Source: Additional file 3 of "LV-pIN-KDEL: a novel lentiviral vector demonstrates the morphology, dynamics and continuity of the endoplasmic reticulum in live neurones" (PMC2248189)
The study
The authors build a lentiviral vector, LV-pIN-KDEL, that makes cells produce a GFP carrying a signal peptide and a KDEL retention motif, so that it is held in the lumen of the endoplasmic reticulum (ER). They use it to image the ER in cell lines, glia and neurones.

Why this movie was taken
It applies the reporter to live nervous tissue. According to the text and Figure 7, it shows a rat cortical neurone in an organotypic brain slice (from E17 embryos), imaged 48–72 h after adding the virus; no other treatment is described. The file's own caption says hippocampal astrocyte, apparently repeated from Additional file 2, so the cell type is not fully certain. Green is the ER-targeted GFP. Single panel, live slice imaging on a confocal microscope. The figure legend gives 2 frames per minute, while the file caption says 2 per second; there are 16 frames. No clock or scale bar is visible in the frames supplied.

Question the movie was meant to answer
What does the ER signal look like in a live cell in brain tissue, and does its distribution change or stay the same over the recording?

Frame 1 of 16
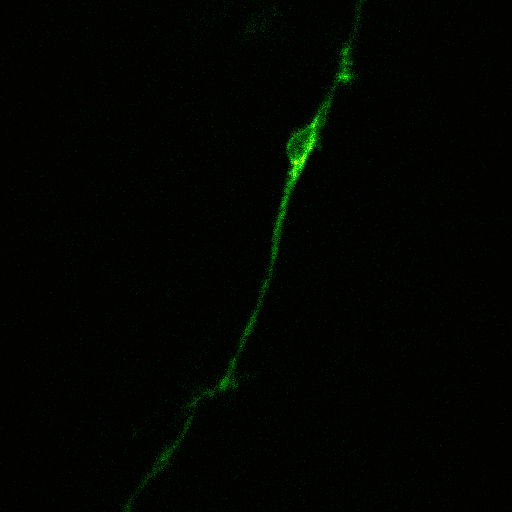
This cell has filled its endoplasmic reticulum (ER) with the GFP reporter, so the signal maps the ER lumen rather than the cytosol. The signal peptide sends the protein into the ER; from other work, KDEL receptors catch any that escapes to the Golgi and return it. In resting hippocampal neurones the ER of soma and dendrites is one continuous compartment (PMC2668765), which folds proteins, makes lipids and stores calcium.

Here the small cell body has a thin labelled rim around a dimmer interior, which fits nuclear envelope and perinuclear ER around a nucleus. The interior is not dark, probably because ER above and below the nucleus adds blur. ER is densest along one flank of the nucleus and at the base of one process, probably where most cytoplasm lies, and a faint bulge of ER projects from that flank. ER continues into two opposite, slender processes, enriched at swellings and bends that may be varicosities or nascent branch points. Both processes leave the field, so "longer" and "shorter" describe only what is in view. Single tubules are not resolved.

The bipolar form suits a young cortical neurone, possibly a migrating one, though shape alone cannot exclude radial glia. No perturbation is described, so the recording tests whether this resting distribution holds.

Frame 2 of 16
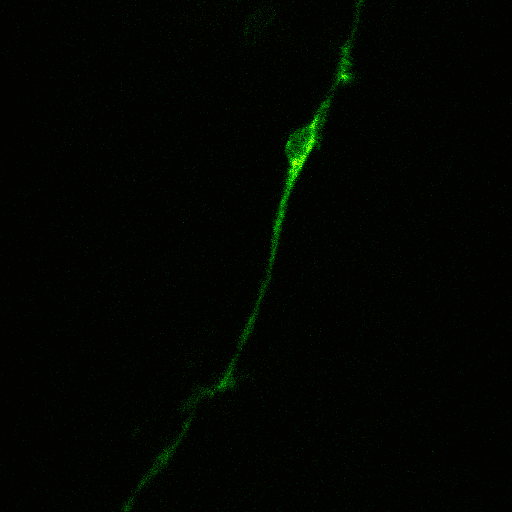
The cell keeps its ER where it was: dense along one flank of the nucleus and at the base of the longer process, with the same enrichments at the swelling on the shorter process and at the bend far along the longer one. All parts of the cell shift sideways together by a tiny amount, which is drift of the slice. Neither the cell body nor its processes clearly advance or retract along their axis, so there is no sign yet of migration.

The nuclear interior and its rim brighten slightly together, as does most of the cell, so nothing suggests that reporter is entering the nucleus. A slightly different optical section would explain this.

A steady pattern need not mean still contents. In other cells, luminal GFP diffuses through the connected ER and tubules remodel within seconds, while microtubule attachments and local cytoplasmic volume probably hold the overall layout. Such exchange would be invisible here, because all the lumen is labelled and single tubules are unresolved.

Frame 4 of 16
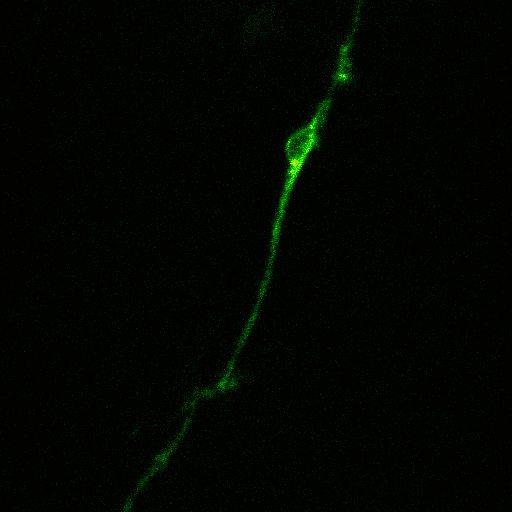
The cell still holds the same ER layout, with the densest ER at the base of the longer process and no net movement of the cell body. The nuclear rim stands out more clearly from its interior, as expected if the reporter stays in the nuclear envelope and perinuclear ER; blur from ER above and below the nucleus would make this contrast vary between scans.

In the shorter process, ER at the root is slightly brighter than at the start and ends bluntly, leaving only faint signal just before the swelling. ER sheets or tubules may have shifted locally, but the optical section cutting this thin, tilted cell at a slightly different depth would do the same. The faint stretch is not evidence that the ER has broken; a few tubules, too dim to see clearly, could keep the lumen continuous.

The swelling and the distant bend keep their ER, so these are probably lasting local stores rather than packets in transit. The conflicting frame rates make this interval either about a minute or a second, so the stability cannot yet be scaled.

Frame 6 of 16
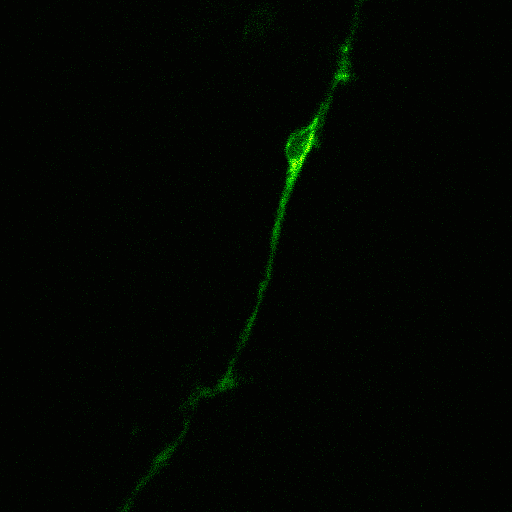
The cell keeps its ER in the same overall layout, and the faint stretch before the swelling on the shorter process again carries clear signal right up to it. That supports the earlier reading that this ER had not broken. As the neck brightens, the root of this process loses about a fifth of its signal, so some ER may have spread outward from the root. A change in the depth of the section through this tilted process would look similar.

Perinuclear ER runs from the base of the longer process past the nucleus into the root of the shorter one and so appears to feed both processes along one side of the cell, where microtubules probably run, though they are unlabelled here. The nuclear interior stays dimmer and has not moved along the cell's axis.

Along the longer process, a short stretch of ER has been thinning steadily since the start relative to the strand on either side, though signal still runs through it. Just beyond it, a slight kink stands out. A fainter kink was there in the first frame, so a fixed bend is more likely than a travelling ER cluster.

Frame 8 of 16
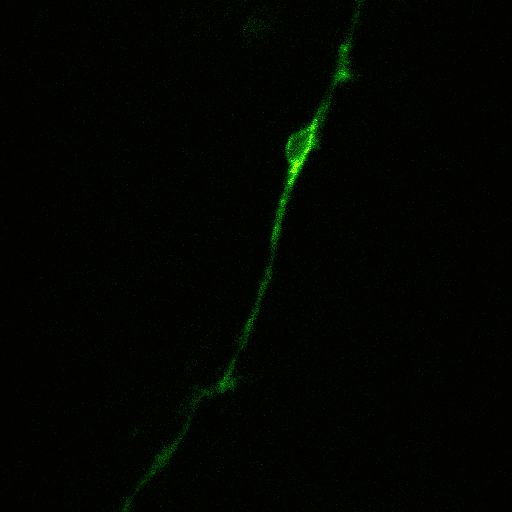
The cell holds its overall ER layout, but one short stretch of the longer process reaches its thinnest. Its signal is now about half what it was at the start, while ER on both sides has not fallen, which makes the process look patchy. The decline built up over successive frames, so it is more than scan noise. Tubules or a luminal swelling may have moved out of this stretch, or the process may have tilted partly out of the optical section.

Signal still runs through the thin stretch. In hippocampal neurones, glutamate breaks the ER into isolated vesicles within 1 to 10 minutes (PMC2668765), which would appear as beads along the whole process. No such beads appear, so this cell shows no visible sign of that stress under the laser, although gaps between unresolved tubules cannot be excluded.

The densest ER stays at the base of the longer process and along the nuclear flank. The root of the shorter process remains fainter than it was, while its swelling keeps its signal, so general bleaching does not explain that loss. The kink midway along the longer process is less obvious and has not reappeared further along, so no ER cluster is seen being transported.

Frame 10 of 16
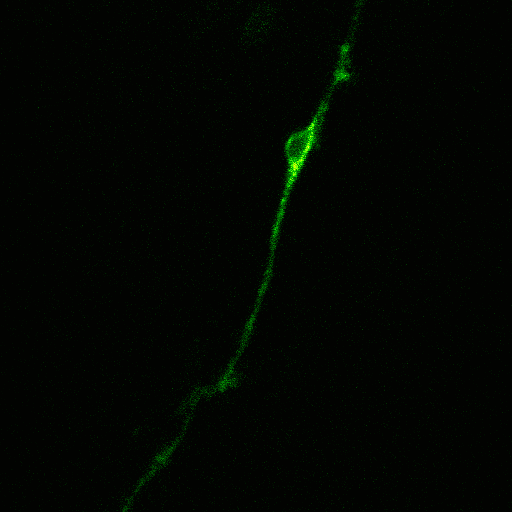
The cell keeps its ER in the same arrangement, and the thin stretch of the longer process has begun to refill, though it is not back to its starting level. A local loss that builds up and then reverses argues against ER fragmentation. It could be tubules shifting within a continuous lumen or a slow change in how the process lies in the section. The nuclear rim still surrounds a dimmer interior, and the cell body has not moved along its axis.

At the swelling on the shorter process, the side bump has become thinner since the early frames, because its edge nearer the cell body has faded. This has lasted several frames, so it is more than flicker, but the bump has not lengthened.

Beyond the distant bend, the strand has lost roughly a quarter of its signal, more than the cell as a whole. A small focus change in that thin segment is more likely than ER withdrawing toward the cell body, because the bend and the enrichment beyond it keep theirs. The persistence of these sites suggests they are anchored or set by local cytoplasmic volume.

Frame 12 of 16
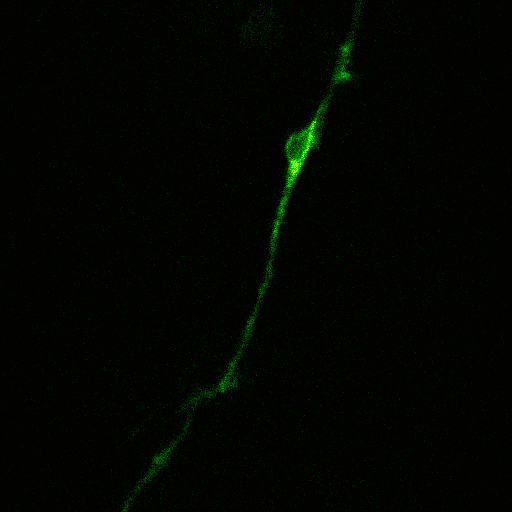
The cell keeps its main ER arrangement, but the enrichment beyond the distant bend changes: ER there gathers into a brighter, more compact spot, while the strand on either side of it does not brighten. Gain at one site while the cell as a whole slowly fades cannot be bleaching. ER may be concentrating in a varicosity, or this swelling may have come into sharper focus. Faint strands still lead to it, so it is not an isolated bead.

The store at the base of the longer process is unchanged. The faint ER bulge on the nuclear flank, present from the start, also persists, probably in a thin shelf of cytoplasm only partly in the optical section.

Just past the distant bend, a short spur of ER stands out mainly because the main strand beside it has become faint; the spur itself is no brighter or longer than in early frames. It points toward a faint patch of signal that was already present, so the cell may have a side branch here, lying mostly out of focus. The faint strand is not good evidence of ER breakage, although continuity through it cannot be confirmed.

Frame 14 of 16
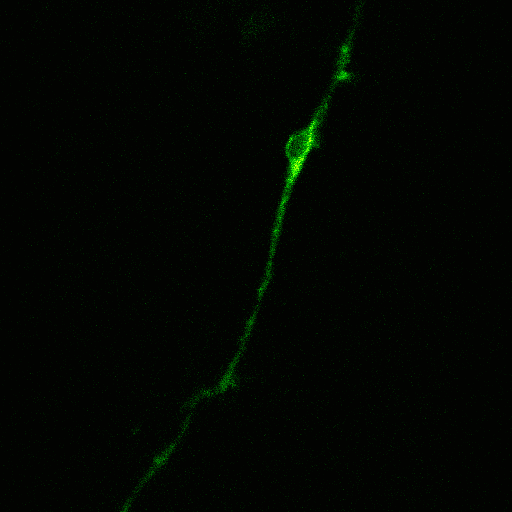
The cell keeps its ER stores in place, and the strand just past the distant bend is again easier to follow as a path to the farther enrichment, though still fainter than at the start. This weakens any suggestion of a break there and favours a shift in focus or unresolved tubules. The spur is slightly less distinct, so ER did not keep extending into it. A side branch lying mostly out of focus remains possible.

The farther enrichment keeps its new compact form, so the gathering of ER there is more than a one-frame flicker. A lasting focus change could still produce it. The thin stretch nearer the cell body has partly refilled and carries a continuous strand.

The bulge on the nuclear flank persists as it has from the start, which makes it a real ER-containing pocket of cytoplasm rather than scan noise.

In the shorter process, the neck before the swelling remains thin and the root stays fainter than it was early on. The swelling's side bump remains bright along its narrow ridge. The bump may be a small protrusion holding ER, such as a nascent branch, but it has not lengthened.

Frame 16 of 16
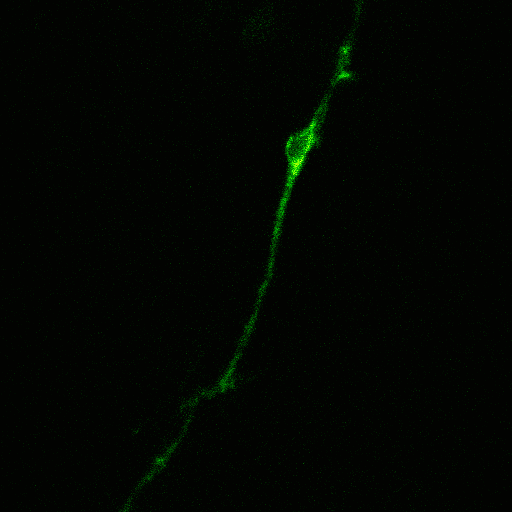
The cell ends the recording with the same ER sites it began with: dense ER along the nuclear flank and at the base of the longer process, the swelling, the distant bend and the enrichment beyond it. The nuclear interior stays dimmer than its rim, as expected if the reporter is still held in the ER. The flank bulge persists. The swelling's side bump is a narrower, sharper ridge without being longer, so neither shows directed growth. A kink midway along the longer process stands out again at its earlier position, which fits a fixed bend.

Within this layout, ER signal has changed locally. The root of the shorter process and the strand past the bend stay fainter, more than the cell as a whole, while the farther enrichment stays more compact. There is no clear migration, outgrowth or fragmentation into beads. Anchoring to microtubules and the shape of the cytoplasm probably hold the layout; measuring luminal exchange would need photobleaching or photoactivation.

The recording covers about 7.5 minutes at the legend's rate, but only 7.5 seconds at the caption's. Embryonic cortical neurones migrate in steps with pauses (PMC2440755), so even 7.5 still minutes would not rule out a migrating cell.

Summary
The cell holds signal-peptide/KDEL GFP in its ER lumen, so the reporter outlines a nuclear envelope around a dimmer nucleus and follows ER into two opposite processes, both of which leave the field. In resting hippocampal neurones this ER is one continuous compartment (PMC2668765) for protein folding, lipid synthesis and calcium storage.

At the start (frame 1), ER is densest along one nuclear flank and at the base of the longer process, with smaller enrichments at a swelling on the shorter process and at and beyond a distant bend. These sites persist at 1.5, 3.5, 5.5 and 7.5 minutes (frames 4, 8, 12, 16) by the legend's rate, or at the same numbers of seconds by the caption's.

Changes are local but some are sustained. A short stretch of the longer process falls to about half its signal by frame 8, then partly refills. The root of the shorter process fades by about a quarter to a third from its frame 4 peak and stays faint, as does the strand past the bend, while the enrichment beyond it becomes more compact from frame 12. These trends exceed scan noise and the cell's slow overall fading, but slow focus change and real ER movement cannot be told apart. The cell shows no clear migration, outgrowth or breakup into beads. Microtubules and cytoplasmic shape probably hold the layout.

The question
In this cell, the ER signal forms a nuclear rim, dense perinuclear ER and strands with local enrichments along both processes. Its large-scale distribution stays the same: frames 1, 4, 8, 12 and 16 show the same stores in the same places, while the amount of signal at a few sites changes.

The pattern holds far better than in the paper's astrocyte movie: the correlation of fine detail across 14 frame steps is about 0.84 here and 0.19 there. The astrocyte also changes shape, this cell's thin outline favours a high value, and the time steps may differ, so this is only a rough comparison.

The movie answers clearly what the signal looks like and that its overall layout holds, but only partly whether the ER is static. Single tubules are unresolved, diffusion within a fully labelled lumen is invisible, and the duration is uncertain by a factor of 60. One untreated cell, whose type is not fully certain, cannot show how general this is.

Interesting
1. ER in one stretch of the longer process thins steadily to frame 8 and then partly refills. Tubules may be shifting inside a continuous lumen, or the process may be tilting through the section. The change is clear; its cause is a guess. Z-stacks with a cytosolic fluorescent protein would separate these.

2. ER beyond the distant bend gathers into a compact spot from frame 12 on. It could be ER concentrating in a varicosity, or the site coming into focus. Confidence in the change is moderate. Longer z-stack imaging with a membrane label would test it. The nearby spur, clearest in frames 9 and 16, flickers without growing and may be an out-of-focus side branch.

3. The cell keeps dense ER along one nuclear flank, continuous with both process roots (all frames). In U2OS cells, ER proteins that bind different microtubules set how asymmetrically ER surrounds the nucleus (PMC8732269), so this could mark a microtubule-rich corridor, or simply where cytoplasm is thickest. Imaging microtubules alongside, then depolymerising them, would test this.

